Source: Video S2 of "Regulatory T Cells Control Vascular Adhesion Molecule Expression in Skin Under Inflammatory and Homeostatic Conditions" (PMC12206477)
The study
The authors use a two-challenge oxazolone model of contact hypersensitivity (CHS) in mouse skin to ask whether regulatory T cells (Tregs) affect the endothelium of dermal microvessels.

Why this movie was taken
To view Tregs and microvessels together in living inflamed skin. Multiphoton intravital microscopy of challenged skin (flank, per the methods) in an anaesthetised Foxp3-GFP Treg reporter mouse, 4 h after the second challenge. GFP (green) marks Tregs; i.v. AF680-albumin (red) labels the microvasculature; yellow structures are hairs. Software surfaces are overlaid on Tregs: green if within 10 µm of a vessel, purple/magenta if farther away. Lines are migration tracks. A few blue surfaces are not explained. Single panel, 3D view; the viewpoint rotates during the video, so apparent shifts of the whole scene are not tissue movement. Stacks every 60 s (2 µm z-steps, 100–150 µm depth); printed clock 0 to 29 min. Scale bar 70 µm.

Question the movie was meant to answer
Where are Tregs relative to the microvessels, and how do they behave over time?

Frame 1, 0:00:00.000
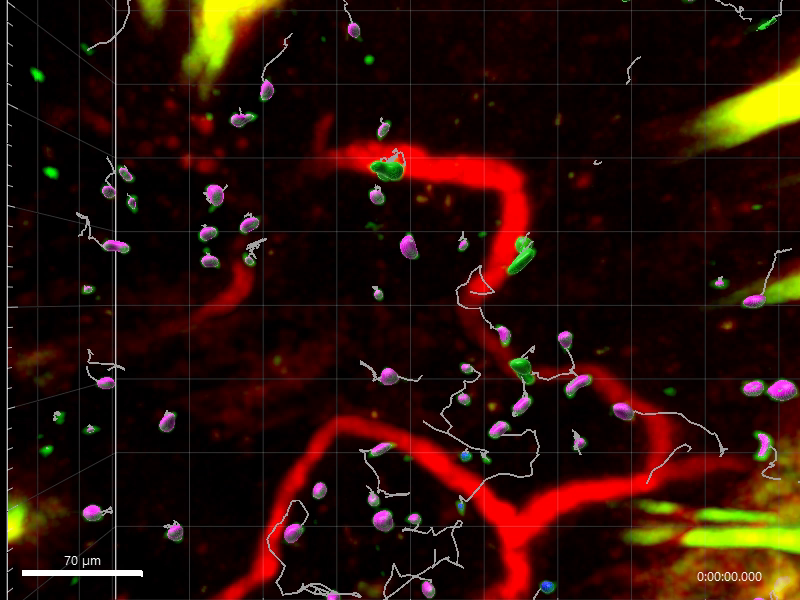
The tissue is inflamed mouse dermis, where Foxp3-GFP regulatory T cells (Tregs) share the interstitium with a branching microvascular network filled with AF680-albumin. In such skin, leukocytes generally leave the blood through postcapillary venules, whose endothelium displays adhesion molecules and chemokines. Tregs restrain this inflammation through cytokines such as IL-10, by contact and by competing for IL-2, so their distance from the endothelium bears on whether they could act on it directly. The movie asks how often they come within that range and whether they stay.

Four hours after the second oxazolone challenge, Tregs are already numerous and scattered through the dermis. Most are classed as more than 10 µm from a vessel; only three small groups are marked as perivascular, all along the same winding vessel. Several "distant" Tregs overlie a vessel in this view, so they presumably lie above or below it. Albumin outlines continuous vessels, mostly about 10–20 µm wide, probably capillaries and small venules, though one frame cannot measure leak.

Rounded and elongated Tregs coexist, consistent with a mix of arrested and crawling cells. The tracks, already drawn at time zero and so probably covering the whole recording, range from tight coils to meandering paths tens of micrometres long, some running beside or across vessels.

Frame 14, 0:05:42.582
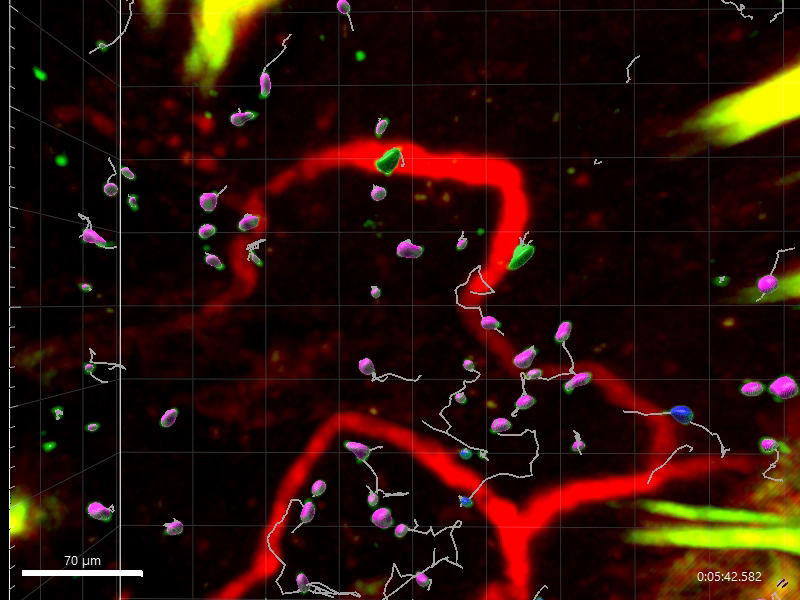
The Treg population divides its effort: a few cells hold position beside the endothelium, while others patrol the interstitium. The two upper perivascular groups keep changing shape but barely move, as expected of cells anchored by adhesion or local chemokine, though contact cannot be confirmed. The lower of them begins as two distinct touching bodies that draw together into nearly one outline by about 5 min, so it may be a pair of Tregs. The third group loses its perivascular class within about 80 s although its two bodies hardly shift, so this is a reclassification rather than a departure.

One Treg crawls roughly 35 µm toward and over the lower bend of that vessel, mostly after the first two minutes. Its surface turns blue on arrival, so blue may also mark vessel proximity. A second creeps about 11 µm up the middle stretch of the vessel in this view, still classed as distant. Many rounded cells hardly shift. Moving cells follow tracks already drawn, confirming that these span the recording.

Albumin signal now bridges a gap in the upper-left vessel, so it is one continuous loop. Plasma may have refilled a briefly obstructed segment, but a small depth shift could also reveal it.

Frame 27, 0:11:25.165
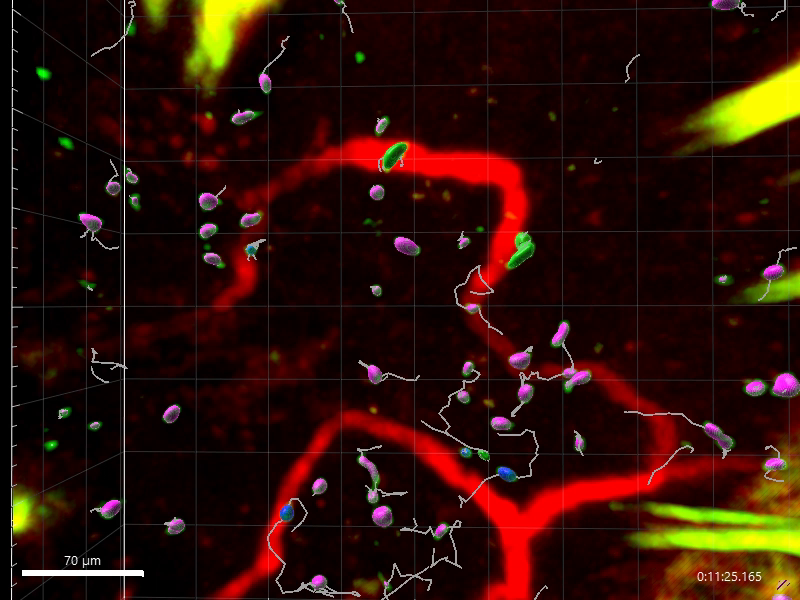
Several Tregs treat the vessel wall as a stop on a patrol route, others run alongside it, and a minority remain beside it. The Treg on the lower right bend crawls about 25 µm onward and loses its blue class as it leaves. Another stays at the lower vessel until about 7:30, then crosses it in this view at roughly 5–6 µm/min, ending on the far side. A third leaves a neighbour it briefly abutted and moves about 12 µm onto the vessel's left limb. Along the winding vessel, one cell of the former third perivascular group crawls about 20 µm to reach a neighbour, and the Treg creeping up the middle stretch adds about 12 µm. Both keep the distant class, so they probably run at another depth. Actin-driven crawling guided by matrix or local chemokine probably underlies these visits, though no chemokine is imaged.

The two long-lived perivascular sites stay occupied. The lower one again shows two bodies, as at time zero, which favours two Tregs pressed together over a new arrival. Blue is an uncertain marker of proximity, because nearly stationary Tregs also switch to it and back.

In the upper left, a side branch dims while the bridging segment is bright and recovers as that segment fades, so the earlier "refilling" was more likely a depth shift.

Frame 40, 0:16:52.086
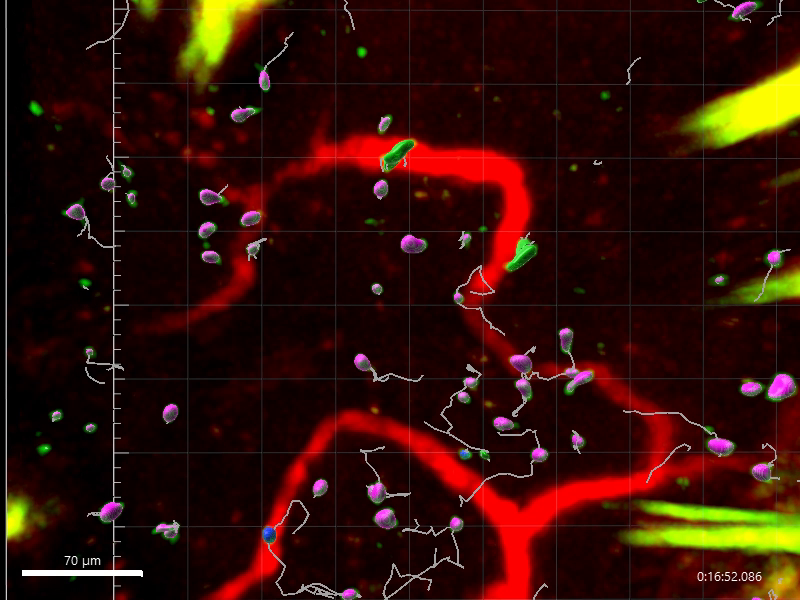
Tregs now use the vessel in three ways: anchoring, following it and leaving. The Treg that reached the lower vessel's left limb continues along that limb in this view, about 15 µm at roughly 3 µm/min, perhaps guided by perivascular matrix, and another rounds the inner bend of the winding vessel by about 10 µm. The Treg that crossed the right limb instead crawls about 25–30 µm into the interstitium, losing its blue class within a minute and pausing by about 15:20. A cell that hardly moves also loses blue, so its meaning stays uncertain.

Both long-lived perivascular sites stay occupied. The upper Treg stretches into a long, narrow shape. At the lower site the second body merges into one outline at about 13–15 min and bulges out again by about 16 min, so it was hidden or pressed close rather than lost, and two Tregs remain likely.

In the interstitium, an elongated Treg near the right-hand vessel rounds up within a minute and then largely stays put, consistent with a crawling cell stopping. The faint albumin signal between the vessels has roughly doubled since time zero while the viewpoint barely changed and the vessels stayed bright. This is consistent with slow albumin leak into the inflamed dermis, though gradual depth or detector drift could contribute.

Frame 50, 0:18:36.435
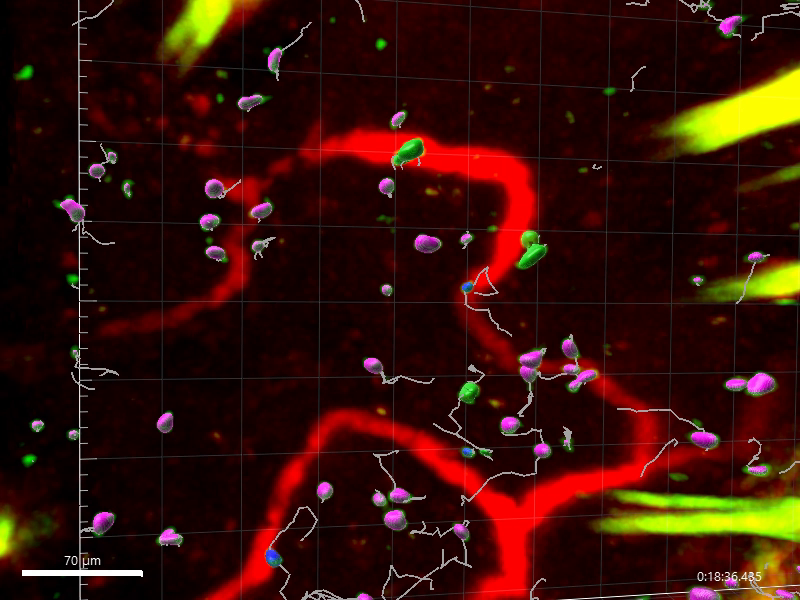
Tregs keep patrolling and resting at the same time, and one commits further to the vessel. The Treg on the lower vessel's left limb advances another 10–13 µm along it, about 7 µm/min, faster than before, and now lies at the limb's inner edge. The Treg rounding the bend of the winding vessel creeps about 6 µm onto its inner edge and turns blue, again linking blue loosely to proximity.

Both long-lived perivascular sites stay occupied. The upper Treg shortens and thickens; at the other, the rounded second body stands clear of the elongated one by 18:05, which fits two neighbouring Tregs better than a protrusion.

In the interstitium, one Treg moves about 8 µm to abut a neighbour. Two adjacent "distant" Tregs become one perivascular surface without visibly approaching a vessel, while another surface splits in two. Some class changes are therefore probably segmentation of touching cells, not migration.

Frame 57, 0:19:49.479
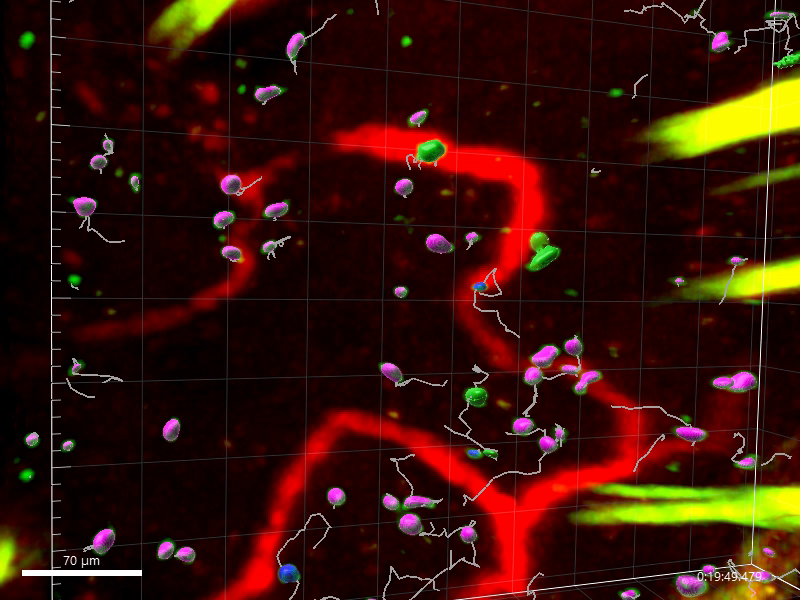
Treg motility is mostly short-range in this minute: cells reshape and adjust against neighbours rather than travel. The Treg following the lower vessel's left limb advances only about 6 µm farther along its track and rounds up at the limb's inner edge, so it may be pausing beside the wall. The upper perivascular Treg contracts into a compact body without leaving. The rounded body at the other long-lived perivascular site stays distinct, further supporting a second cell.

In the interstitium, one Treg of a touching pair near the winding vessel lengthens and shifts about 6 µm away while its partner rounds. Nearby, another Treg closes on a small, tightly coiling neighbour until they almost touch. Such brief encounters probably reflect scanning of a crowded niche, though antigen-presenting cells are unlabelled.

The upper-left vessel loses its bridging albumin signal again within one stack, consistent with the depth shift suggested earlier, though intermittent perfusion cannot be excluded.

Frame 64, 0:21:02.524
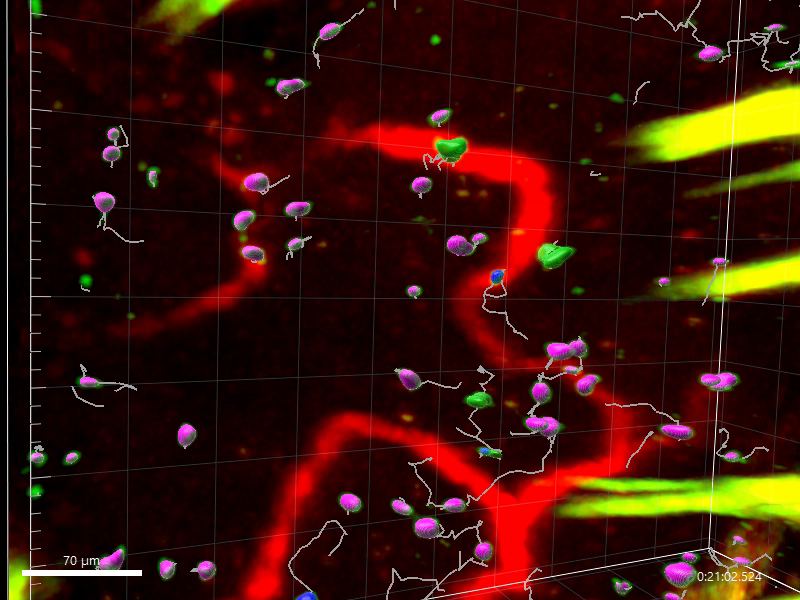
Tregs in the interstitium are gathering into small groups while one wall-following cell leaves its vessel. Near the winding vessel, three neighbours are together by the stack at about 20:10, one sampling step after they were apart, and stay so; two other pairs nearby draw into apparent contact. Another Treg crawls roughly 8 µm toward the trio. Shared chemokine or an unlabelled antigen-presenting cell could draw them together, though cells at different depths can appear to touch. Between the limbs of the lower vessel, an elongated Treg separates from its neighbour by roughly 13 µm and shortens.

The Treg that followed the left limb resumes crawling but veers inward, ending roughly 15 µm from the limb's inner edge as it nears the edge of view; part of that gap comes from the turning viewpoint. Its suspected pause was therefore a prelude to departure. The blue-marked Treg at the inner bend instead advances farther along the wall. At the lower long-lived perivascular site the two bodies press together, with a seam still visible between them.

One stationary Treg turns blue only while albumin bridges the upper-left vessel, then reverts when that signal disappears. Some class changes therefore probably reflect which vessel segments were detected, not Treg migration.

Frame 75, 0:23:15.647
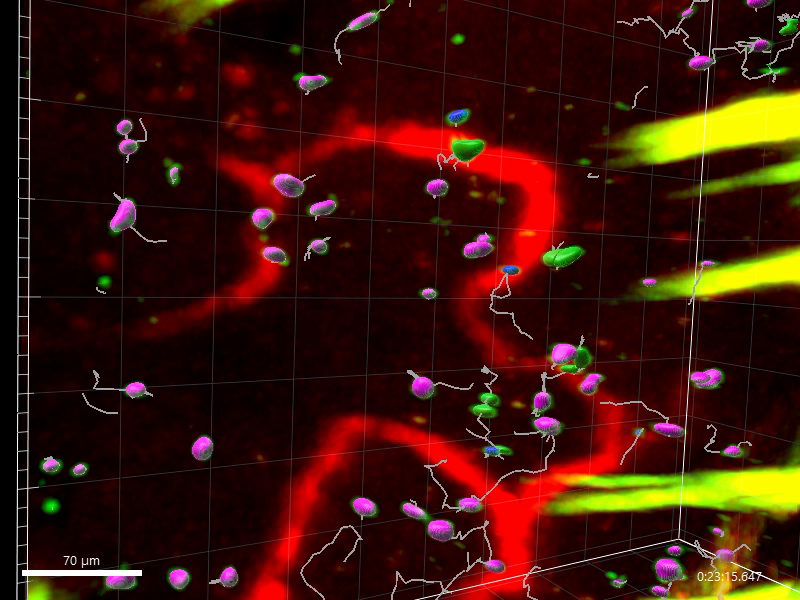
Tregs far from the vessels switch from resting to crawling, while those beside the endothelium stay put. In the interstitium to the left of the network, one rounded Treg stretches out at about 22 minutes and by the end has shifted roughly 8–10 µm. At about the same time, an elongated Treg below it moves some 12–15 µm along its track, mostly within one stack, then advances a little more and rounds up. This stop-and-go pattern fits actin-driven polarisation followed by arrest, probably while scanning, though no target is labelled.

Both long-lived perivascular sites stay occupied; at the lower one the two bodies lie side by side as a single elongated form. The Treg that left the left limb moves out of view.

The trio near the winding vessel stays together and keeps its distant class. In the neighbouring group lying over that vessel, one Treg of a touching pair and a small Treg beside it become perivascular after only small movements. In that same stack, albumin again bridges the upper-left vessel and the stationary Treg by the upper vessel turns blue again. This strengthens the view that some class changes track vessel detection; whether depth or perfusion alters the signal remains open.

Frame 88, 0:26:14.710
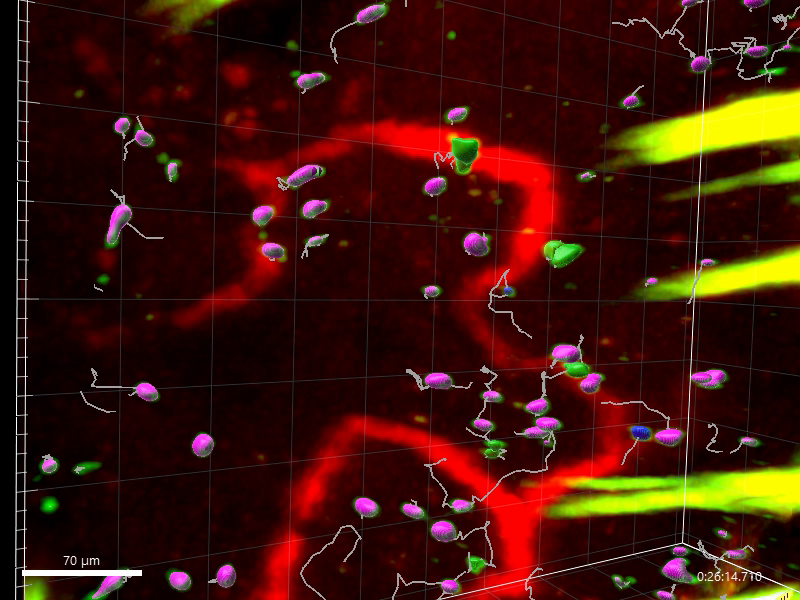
Tregs now show crawling in stages, while cells at the vessel probe without leaving. In the interstitium above the lower vessel, a rounded Treg first pushes a protrusion along its track at about 25:05; its body follows at about 26:00, shifting roughly 9 µm. This order fits actin-driven extension followed by myosin-assisted body movement, though neither protein is imaged. Near the upper-left vessel junction, another Treg elongates over the same period and shifts about 10 µm.

The blue-marked Treg at the inner bend of the winding vessel reverses its earlier advance and creeps roughly 12 µm back down, apparently still patrolling beside the wall. The upper long-lived perivascular Treg extends a lobe away from the vessel, lengthening by several micrometres while its body stays anchored; the pair of bodies at the lower site round up side by side. Between the limbs of the lower vessel, another Treg turns perivascular at about 24:10 and keeps that class.

In that same stack, two closely spaced Tregs between the vessels and the stationary Treg by the upper vessel lose their proximity classes together with little movement, again suggesting altered vessel detection rather than departure. Albumin signal between the vessels keeps rising in a nearly still view, continuing the apparent slow leak.

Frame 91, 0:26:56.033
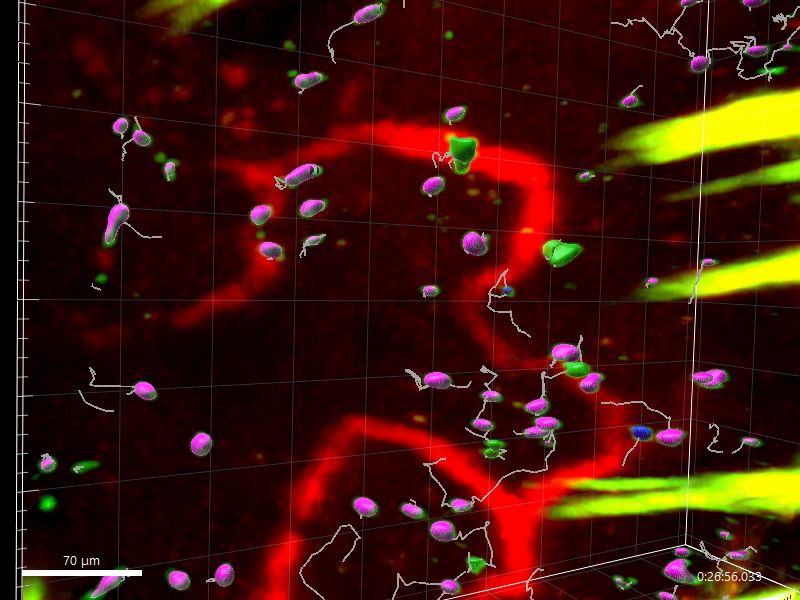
The Tregs and vessels show no resolvable change over these 41 s. Every Treg keeps its shape, proximity class and place relative to its neighbours and the albumin-filled vessels, and the slight drift of the scene is the rotating viewpoint. Because stacks are taken 60 s apart, all of this probably comes from a single stack, so it does not show that the Tregs have stopped. At the 3–7 µm/min seen earlier, a crawling cell could move several micrometres before it is next sampled.

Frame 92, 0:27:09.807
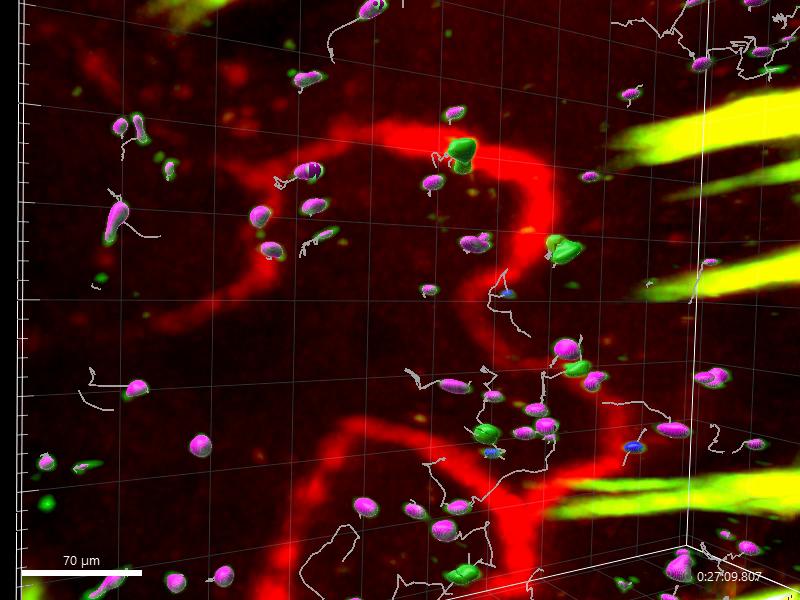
Several Tregs take a crawling step together, which supports the view that the previous stillness was a sampling gap. All these shifts appear at one stack update, so each could have taken up to a minute.

Between the vessels, an elongated Treg moves about 10 µm along its track, and the blue-marked Treg at the right of the winding vessel slides a similar distance along it in this view. Far to the left, beyond the upper-left junction, a rounded Treg stretches out, while the elongated one at the junction shortens. One of the trio pulls about 5 µm away from its partners, so that cluster is loosening.

Just above the lower vessel, a "distant" Treg and a perivascular neighbour give way to one larger perivascular surface with a seam across it. This probably reflects two cells meeting, because the distant cell advanced only about 6 µm. The same happens at once between the limbs, where a distant and a perivascular Treg also become one seamed perivascular surface, so touching a perivascular cell seems enough to change a neighbour's class. A small cell beside the first pair turns blue without moving.

The long-lived perivascular Tregs stay: the upper one keeps its lobe, and the two bodies at the lower site remain distinct, consistent with reshaping while held in place.

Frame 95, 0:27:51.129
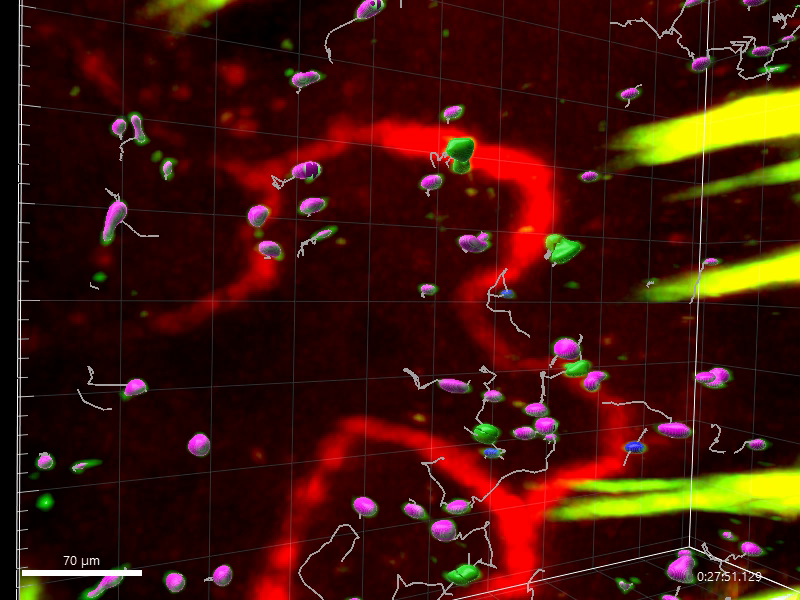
The Tregs and the microvessels show no resolvable change over these 41 s. Every Treg keeps its shape, proximity class and place relative to its neighbours and to the albumin-filled vessels, and the only shift is the slow turn of the viewpoint.

As in the earlier still interval, this is probably a single stack shown throughout, so it does not show that the cells have arrested after their crawling step. For the same reason, the loosened trio, the merged perivascular surface above the lower vessel and the second lobe on the lower long-lived perivascular Treg gain no support from persisting here. Only the next stack can show whether the two cells stay joined or whether the Treg leaving the trio keeps moving away. The albumin outline is also unchanged, which says nothing new about perfusion or leak.

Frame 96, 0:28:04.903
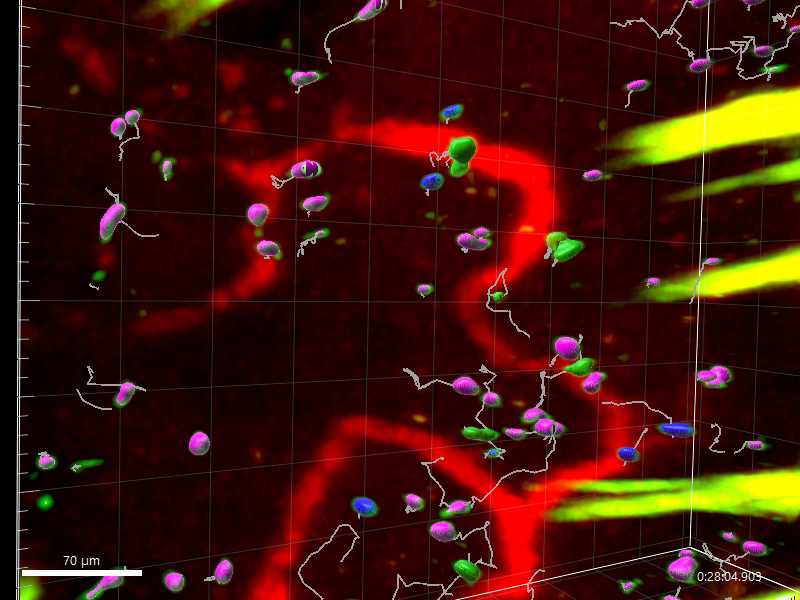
Tregs keep taking short crawling steps, and the group near the winding vessel disperses further. At this new stack the departing member of the trio shifts another 5 µm or so away while its former partners stay close, so its departure is a sustained move. Nearby, the elongated Treg between the vessels advances about 7 µm along its track, rounds up and nears a neighbour, suggesting another step followed by a pause. Far left, another Treg lengthens as it crawls about 7 µm.

The merged perivascular surface stays single but flattens, which favours lasting apposition, though poor segmentation remains possible. The small Treg on the inner bend moves about 5 µm toward the vessel and changes from blue to perivascular. Both long-lived perivascular Tregs hold position, each still two-lobed.

Several nearly stationary Tregs turn blue together, so blue still need not mean migration. The one by the upper vessel was unmarked while albumin already bridged the upper-left vessel, so my link to that bridge was too simple.

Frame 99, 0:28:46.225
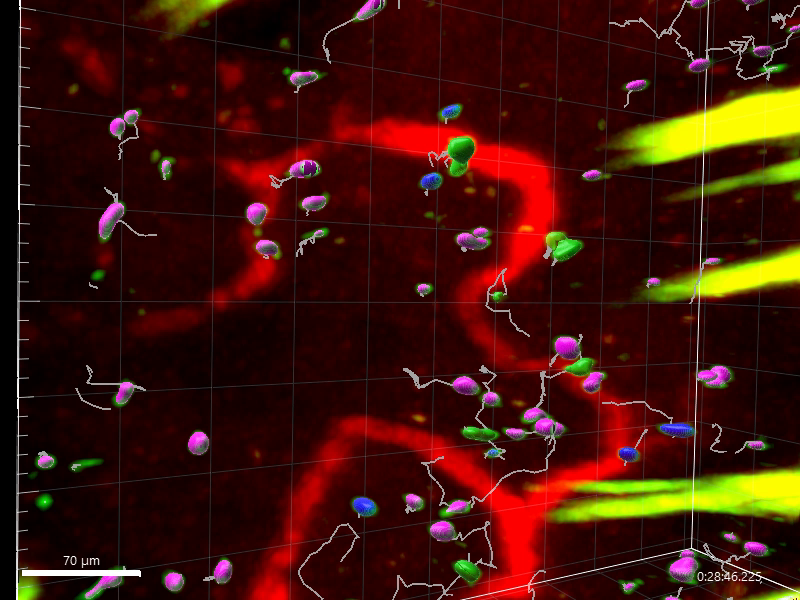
The Tregs and microvessels show no resolvable change over these 41 s. Every Treg keeps its shape, proximity class and place relative to its neighbours and the albumin-filled vessels, with only the viewpoint turning slightly. This is probably one stack shown throughout, as in the two earlier still intervals, so it says nothing about whether crawling has stopped. It also adds no support for a lasting contact in the merged perivascular surface, or for further dispersal of the trio.

Near the end of the recording, most Tregs are still classed as interstitial. A minority lie at the vessels, including the two long-lived perivascular Tregs, which have held their places for about 28 minutes while reshaping. Such persistence would give them time to act on nearby endothelium through contact or short-range cytokines, but the movie shows proximity only, not signalling or an endothelial response.

